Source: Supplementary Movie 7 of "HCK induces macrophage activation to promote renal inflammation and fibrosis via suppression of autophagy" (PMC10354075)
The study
The authors remove or inhibit HCK, a SRC family kinase, in mouse macrophages and in mice, and test macrophage behaviour and kidney injury.

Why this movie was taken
It is one of 12 movies of bone marrow-derived mouse macrophages migrating in Matrigel (1-4 wild type, 5-8 HCK knockout, 9-12 treated with the inhibitor dasatinib). By this numbering it shows HCK-knockout cells. Cells were suspended in Matrigel in a glass-bottom chamber and imaged live every 3 min for 10 h. Frames are projections of z-stacks (30 µm steps), converted to 8-bit and thresholded; no fluorescent marker is described. Each circle marks one cell detected by TrackMate; coloured lines are cell tracks (the meaning of individual colours is not given). The first 15 images were removed for analysis, which fits the 185 frames here. No panel layout is described; no clock or scale bar is visible in the frames supplied.

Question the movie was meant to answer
How do macrophages lacking HCK move within a 3D matrix over several hours?

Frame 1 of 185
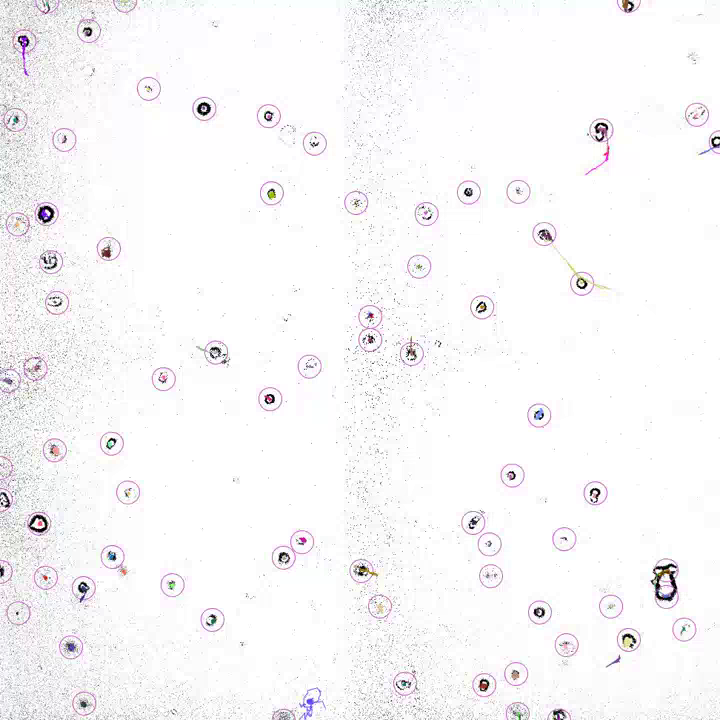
These are bone marrow-derived macrophages, most likely HCK knockouts by the movie numbering, suspended singly in Matrigel, a dense basement-membrane gel rich in laminin and collagen IV. To move here, a macrophage must push out actin-driven protrusions, grip the matrix through integrins, and squeeze through or digest a path. In other work, macrophages in Matrigel mostly use this slow, elongated, protease-dependent mode, and HCK supports it by helping podosomes assemble into matrix-degrading rosettes; related kinases such as LYN and FGR might partly compensate. The movie asks how much 3D movement remains without HCK.

At this point most cells are compact and rounded, appearing as small closed outlines without long protrusions, as expected of cells that have not polarised. They are scattered and mostly separate, though one larger elongated object carries overlapping detections and is probably two touching cells. Faint, speckled cells probably lie between the widely spaced focal planes, so their shape cannot be judged.

Most tracks are tight knots on the cell body, while a few extend several cell diameters. Because these lines are already drawn in the first frame, they may include movement outside this moment, so they hint at a mostly stationary population with a motile minority but do not yet show it.

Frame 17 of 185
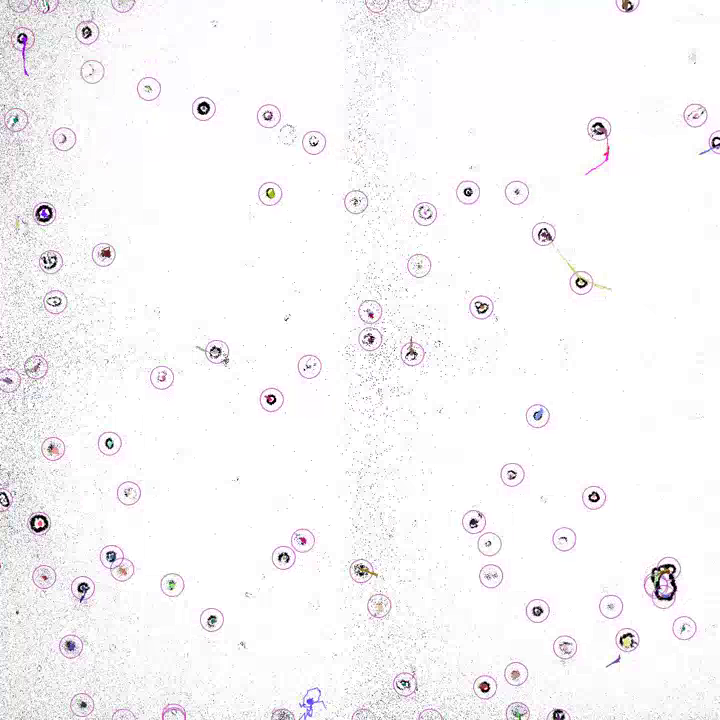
The macrophages stay almost where they were over these roughly 48 minutes, but they are not inert. Several reshape in place: the lower of two large cells near the shaded edge shifts between angular and round outlines, and another in the opposite half closes from an irregular contour into a compact ring. Such shape changes without travel fit an active actomyosin cortex whose pushes are not yet gaining grip or opening a path, although slight focus shifts can also alter a thresholded outline. Clearly outlined cells shift by no more than about a third of a cell diameter, and no cell extends a lasting protrusion. The probable touching pair rearranges its outline but remains in place. The shading probably comes from joined image tiles, not from a denser region of gel.

The long tracks have not grown, so they probably show whole-recording paths, with most of that travel still to come. Weak podosome-driven invasion without HCK could explain the stillness, but so could slow adaptation to the gel; this movie alone cannot separate them. Faint cells gaining or losing circles reflect detection, not arrival or death.

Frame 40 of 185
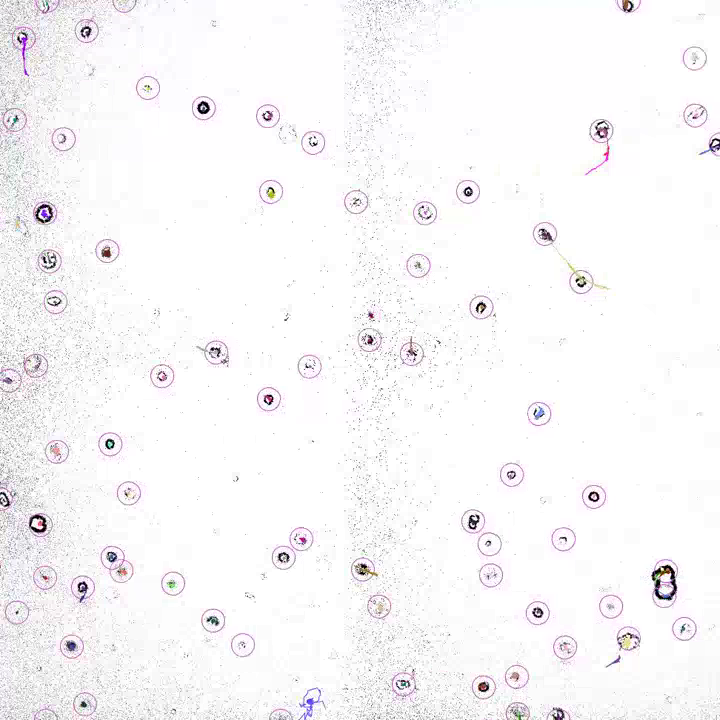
The macrophages keep reworking their cortex without turning that work into travel. Over about 69 more minutes nearly all stay within half a cell diameter of where they were. The lower large cell near the shaded edge shows this best: its rounded outline becomes irregular, stretches into an oval midway, then shortens again while its centre barely moves. The second large cell, higher along the same edge, stays a smooth ring. Contractility and brief protrusion are therefore probably intact, and what is missing is a stable front that grips or opens the matrix.

The small shifts that do occur point in different directions, so they look like individual cells probing rather than the gel drifting. One cell in the upper part of the opposite half edges slightly along its long track, but the other long-track cells remain near one end of theirs, which supports reading these lines as whole-recording paths.

After nearly two hours, slow adaptation still competes with weak matrix invasion as an explanation. The touching pair stays together, its outline now resembling two stacked cells.

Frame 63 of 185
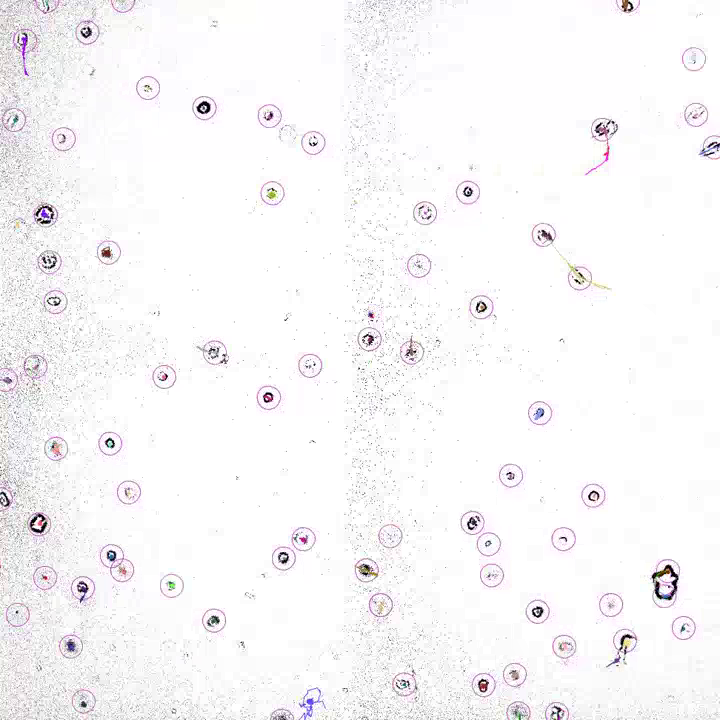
A few macrophages are starting to polarise, while the population as a whole stays put about three hours in. The clearest cases are cells that own long tracks: one midway along the clearer half changes from a compact ring to a slim outline lying along its track, the cell at that half's outer edge stretches along its own, and the upper one broadens into a two-lobed shape. Their bodies move half a diameter or less, so this is probably actin-driven protrusion ahead of real translocation.

The large cell near the touching pair narrows, rounds up, then narrows again, and in roughly the last 20 minutes a thin two-edged process grows from it toward a short track nearby. Its earlier shape changes did not last, but this process is new and still lengthening, so the cell may be starting to hold a front.

Elongation without HCK argues against a complete block in polarising and gives some support to slow adaptation in this minority. The many cells still compact fit weak invasion equally well, and only comparison with wild type could separate the two.

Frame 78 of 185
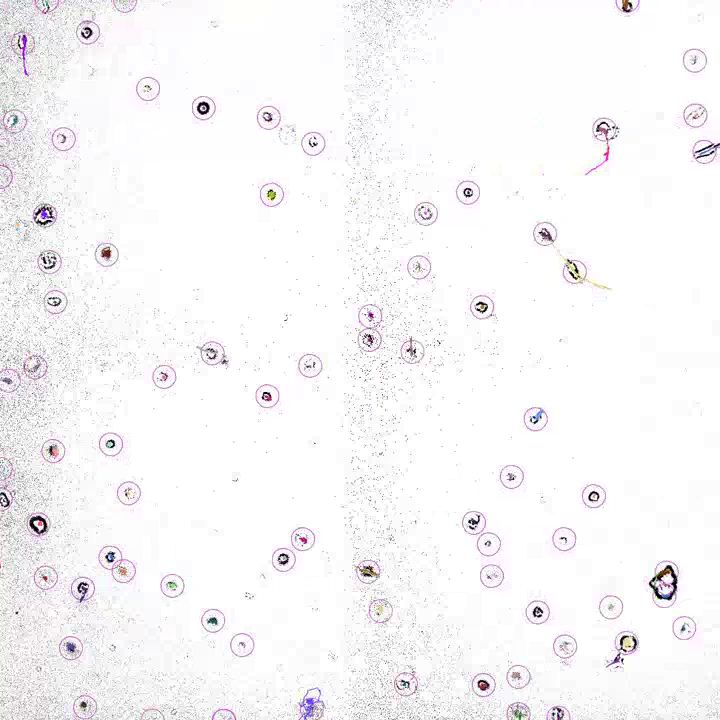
Polarisation is now turning into slow translocation in a very small minority. Over these 45 minutes the slim macrophage midway along the clearer half advances about half a cell diameter along its track, in small steps that keep one direction, and its outline fills out into an oval. The strongly elongated cell at the outer edge also shifts inward along its long axis, although part of that may be more of its body entering the field. Such persistence suggests that their actin-driven fronts now hold through adhesion, with the rear following through contraction. Without HCK, some 3D traction therefore remains, perhaps supported by related kinases.

Other cells hold a front but do not travel on it. The macrophage beside the touching pair keeps its thin process while the main body rounds up behind it, so protrusion there is not followed by the pull that would bring the body forward. The upper two-lobed cell has not advanced. Most others stay compact, so slow adaptation may explain the movers, while weak matrix invasion remains plausible for the majority.

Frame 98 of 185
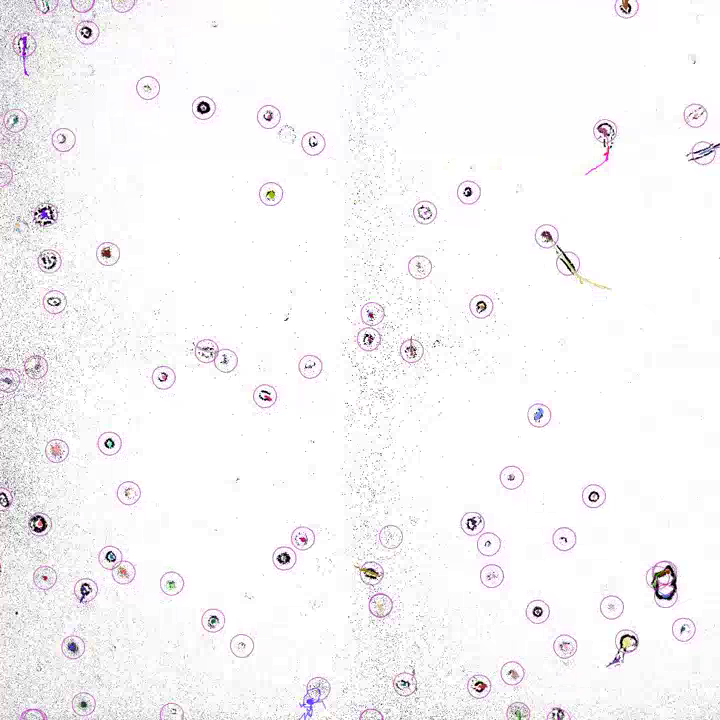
The best-polarised macrophage now takes on the stretched, mesenchymal-like form expected of invasion through dense matrix. Over this hour, the cell midway along the clearer half draws out from an oval into a long spindle. Its leading tip advances about 0.8 of a detection-circle diameter, almost to the compact neighbour, while its rear follows about half as far. Protrusion and front grip therefore outpace rear retraction or path opening, which probably limits its speed. Without HCK, a front can still hold for at least an hour; whether the neighbour, a softer path or chance sets its direction is unclear.

A macrophage midway along the shaded half also begins to travel, moving about 0.3 of a circle diameter along its short track. The outer-edge cell stays elongated, with its tip further into the field, and the upper cell extends a tail-like outline along its track without its body advancing. The cell beside the touching pair keeps its process.

Most other macrophages remain compact and nearly stationary five hours in. Slow adaptation alone now explains that majority less easily, though weak invasion remains unproven without wild type.

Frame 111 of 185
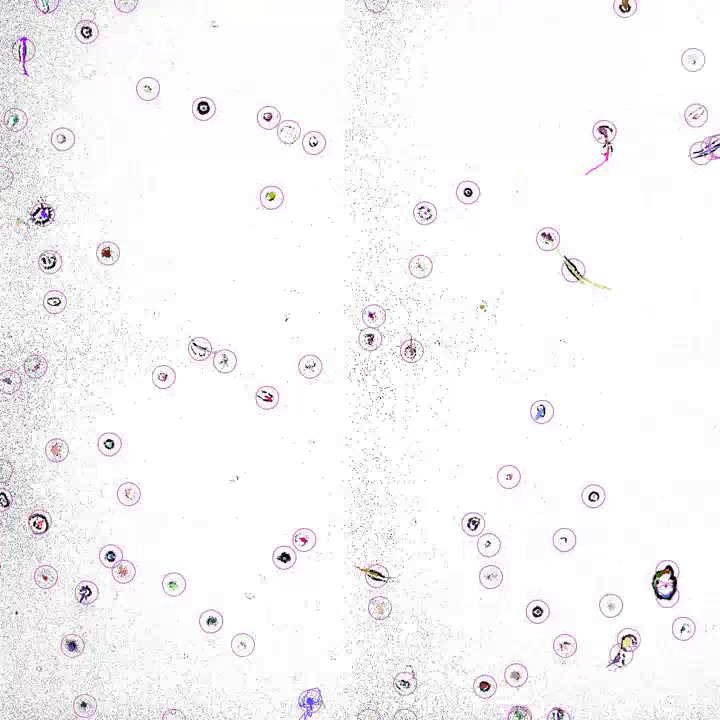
Polarisation is spreading to a few more macrophages, but the fronts they form are still not committed to one direction. Over these 39 minutes a macrophage near the line between the two halves draws out from an oval into a slim spindle along its track. The one midway along the shaded half slims and moves on by about 0.3 of a detection-circle diameter, and so does the one near the opposite outer corner. Late onset in these cells keeps slow adaptation in play.

The established spindle gains a little more ground, then backs away from its compact neighbour: both ends shift together along its existing track, mostly in the later part of the interval. Its front therefore was not stable, and this weakens the idea that the neighbour guides it. The cell has probably switched its contractile rear to the other end, perhaps reusing a path it already opened.

One sharply outlined, compact macrophage in the clearer half disappears near the end of the interval. Its ring breaks into speckles within about 6 minutes, without any sideways travel, and no neighbour changes with it. It may have died and lost its refractile edge, or slipped between the widely spaced focal planes. Most others remain compact and in place, so elongation without HCK still yields little net travel.

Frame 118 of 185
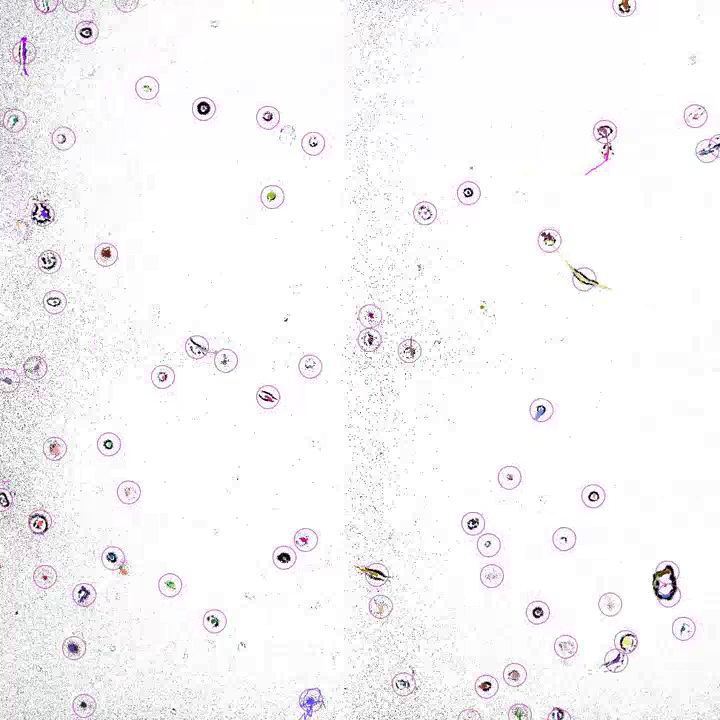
The reversed macrophage now keeps its new direction, so its switch of polarity looks like a real new front rather than a brief recoil. Over these 21 minutes the spindle midway along the clearer half moves further from its compact neighbour, in small steps that all point the same way. Its centre covers a little over half a detection-circle diameter, and its body stays slim and lies along its track. Actin-driven protrusion and rear contraction therefore seem coupled again. Travelling back through matrix it already crossed probably lowers the resistance, although degradation cannot be seen here.

The outer-edge cell gives up its front: its tip withdraws by more than half a circle diameter. The upper large cell near the shaded edge, rounded for hours and lately angular, begins to push out a narrow process on one side while its body stays put.

Elsewhere, shape still changes more than position. The spindle between the two halves stays elongated but barely moves, and beside the touching pair the round body holds its place while the far end of its process edges away. Most others remain compact, so polarity alone does not ensure travel without HCK.

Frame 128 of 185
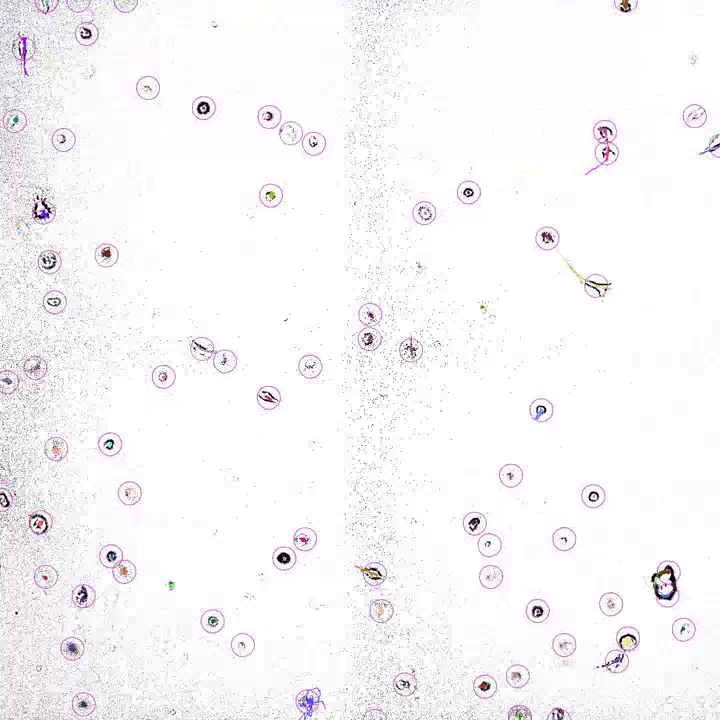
The leading macrophage keeps its reversed direction, but its front is changing from a single narrow tip into a broad, probably split one. Over these 30 minutes the spindle midway along the clearer half moves about 0.6 of a detection-circle diameter further from its compact neighbour, and from about the middle of the interval its advancing end splays into two diverging edges while the rear stays tapered. This cell has probably reached the end of the path it opened earlier and is now probing uncut matrix with competing actin-driven protrusions. Its rear still follows, so contraction and adhesion turnover remain coupled.

Several other fronts do not hold. The outer-edge cell keeps withdrawing until much of it leaves the field, the spindle between the two halves widens and shortens without travelling, and the one midway along the shaded half turns back, giving up about a quarter of a circle diameter. The upper large cell near the shaded edge keeps its process but stays in place. The upper cell's "tail" now resolves as a distinct outline with its own detection, so it may be a second cell rather than a process. Most other macrophages stay compact and in place: without HCK, protrusion recurs but sustained invasion remains rare here.

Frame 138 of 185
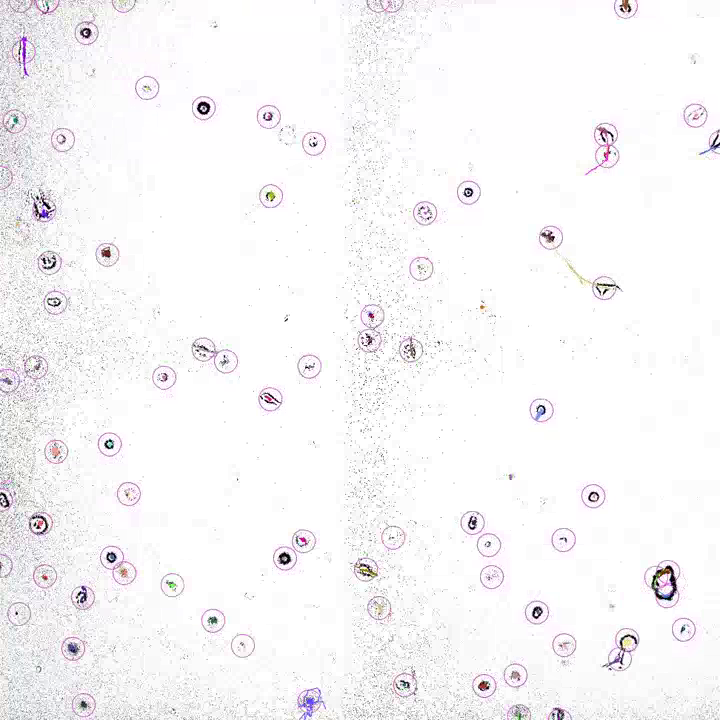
The leading macrophage seems to be settling competition within its front without stopping. Over these 30 minutes, the cell midway along the clearer half advances in small steps by about a third of a detection-circle diameter, while its splayed end becomes a wedge with one longer tip in the direction of travel. Probably one actin-driven protrusion has gained better grip and the others are being drawn in, although the slow pace fits resistant matrix ahead.

The spindle between the two halves, which had widened in place, now turns back along its track by about 0.4 of a circle diameter, undoing most of the ground it had slowly gained. It therefore reverses polarity much as the leading cell did, and does so over matrix it has already crossed.

Beside the touching pair, the far end of the process draws closer to the round body and the narrow stalk between them is visible again. This favours one cell with an extended process, though two touching cells remain possible. Most other macrophages hold their positions, so travel without HCK is still intermittent and rare here.

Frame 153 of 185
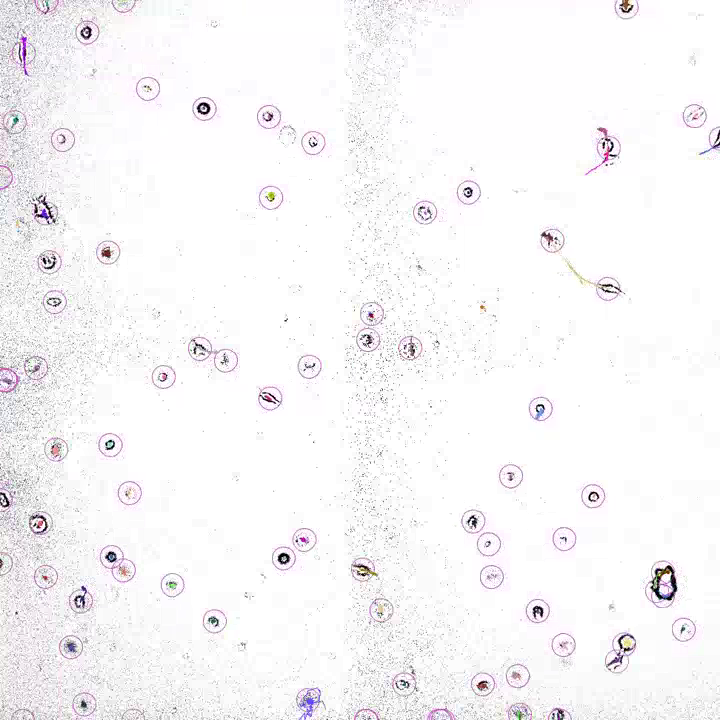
The upper macrophage of the clearer half now carries its body forward, the step that was missing when it only extended a tail-like outline. Over these 45 minutes its rounded body shifts about half a detection-circle diameter along the track, mostly in the first half of the interval. Broken outline remains just ahead of it, where the separate "tail" had been. This fits a leading process that gripped the matrix before rear contraction pulled the body in, but a second, poorly focused cell ahead cannot be excluded.

The leading macrophage resolves its wedge into a slim spindle with one long tip, and creeps about a third of a circle diameter to the furthest point of its outward run about 12 minutes before the end. It then stops and slips back slightly while the tip shortens. A single front is therefore not sufficient for lasting progress; resistant matrix or fading protrusion could each explain the halt.

The upper large cell near the shaded edge shortens its first process and pushes out a corner on the other side, so its protrusive pole is probably shifting while the body stays put. The spindle between the two halves stalls again. Most others stay put after more than seven hours, so without HCK individual steps still work but seldom add up to sustained travel.

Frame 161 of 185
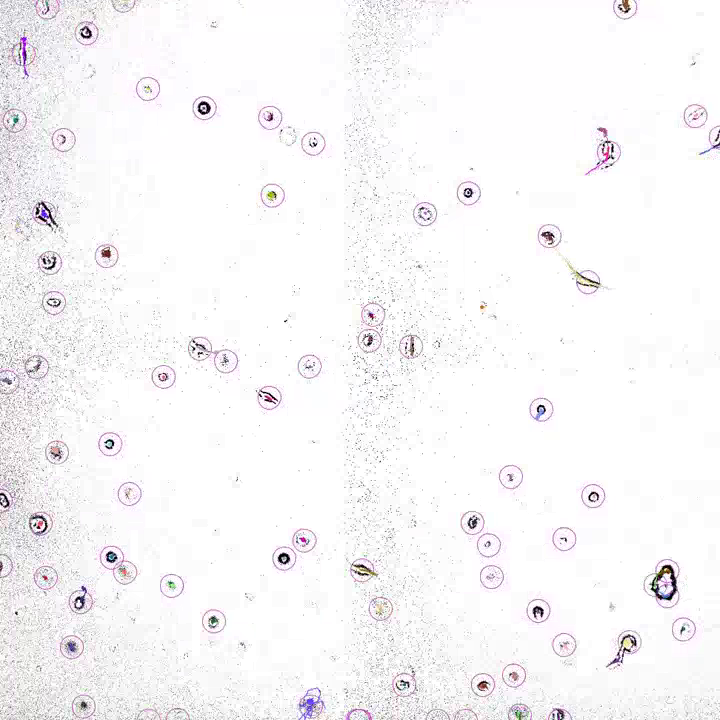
The leading macrophage has reversed polarity again and now moves faster than in any earlier interval described here. Over these 24 minutes, the slim cell midway along the clearer half heads back toward its compact neighbour. It starts slowly, loses its old tip, then speeds up, and its centre covers nearly one detection-circle diameter. The cell now retraces matrix it has already crossed, so the speed supports reuse of an opened path and suggests that new matrix, more than contractility, limits it. A stronger new front could also explain the burst.

Beside the touching pair, the round body and its process form one continuous teardrop, strengthening the one-cell reading. The upper macrophage again extends along its track, with its centre following only slightly. The upper large cell near the shaded edge has swapped sides: its first process is gone and a tapered one points the other way. A faint macrophage close to the line between the two halves, compact until now, draws out into a slim rod after nearly eight hours, so some cells polarise very late. Most others stay put: without HCK, fast movement is possible but rare here, and reversals cancel much of it.

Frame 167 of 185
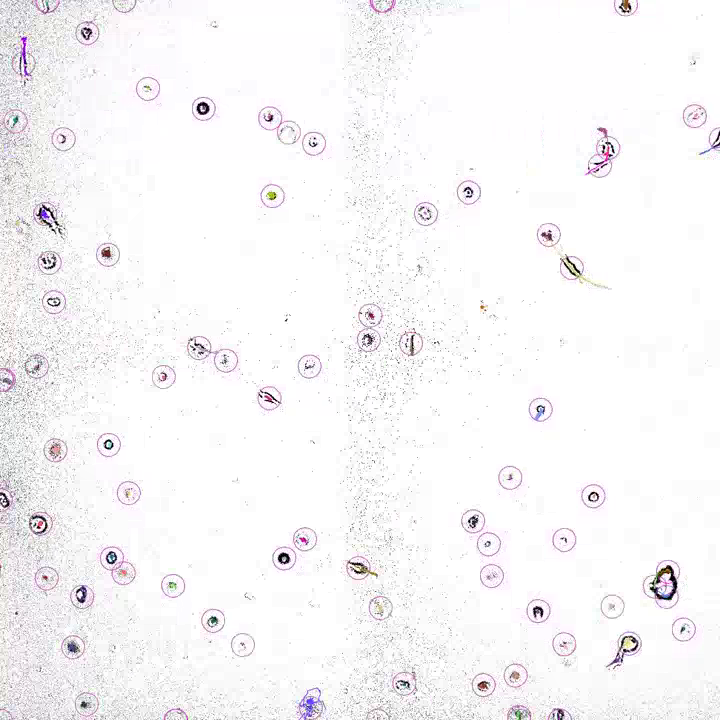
The leading macrophage keeps its return direction but loses pace as it nears its compact neighbour. Over these 18 minutes its centre covers nearly another detection-circle diameter along its old track, mostly in the first half. As it slows, it fills out from a slim spindle into a broader body with two near-parallel edges. This probably means the rear kept contracting and drew in while the front met more resistance or lost protrusive drive. Rapid retracing still favours an already opened path, but the slowdown shows that such a path does not guarantee steady speed.

The upper macrophage's extension has thickened into a second closed outline with its own detection, so my one-cell reading is less secure: a swollen leading process and a second cell both remain possible. The elongated cell at the upper shaded edge shifts lengthwise by under half a circle diameter, and the large cell below it broadens its tapered process. Most others stay put, so HCK-independent movement remains confined to a few cells.

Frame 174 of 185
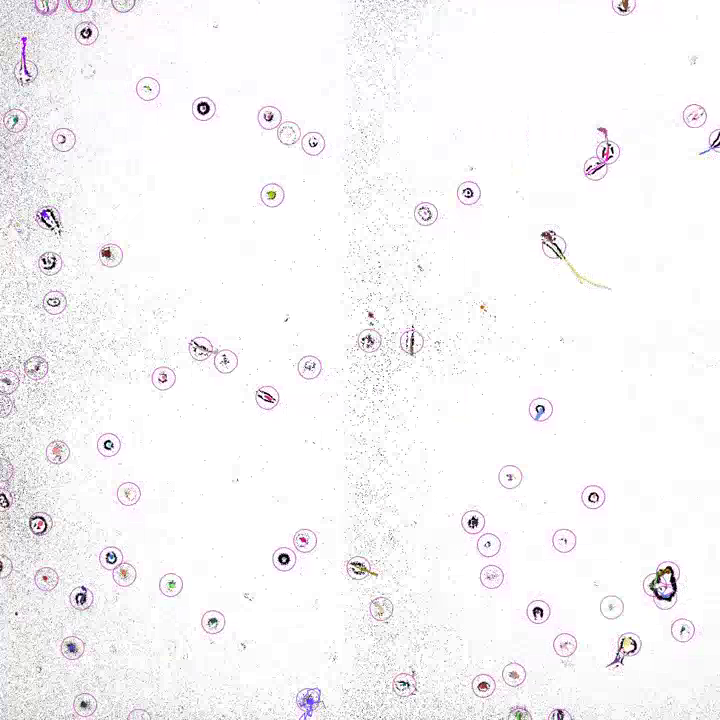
The leading macrophage completes its return and reaches its compact neighbour, showing that the previous slowdown was temporary. Over these 21 minutes it advances slowly at first, while speckled outline appears in the gap ahead and then joins the neighbour's edge, probably a thin protrusion. Its body then speeds up, and its tracked position shifts by just over one detection-circle diameter, though the last part of that also reflects the two cells being marked as one. The front probably regained grip before rear contraction drew the body forward. The neighbour hardly moves, and the two outlines meet under one circle; this may be contact or overlap at different depths, not fusion. Retracing a known path still explains the direction as well as attraction would.

The elongated cell at the upper shaded edge continues lengthwise by just under half a circle diameter. The late-polarising rod near the line between the two halves keeps lengthening. The upper macrophage's two outlines both stay slim and separately detected, which leans toward two cells. The upper large shaded-side cell shortens its process in place. Most others remain stationary, so without HCK efficient steps occur but remain confined to a few cells.

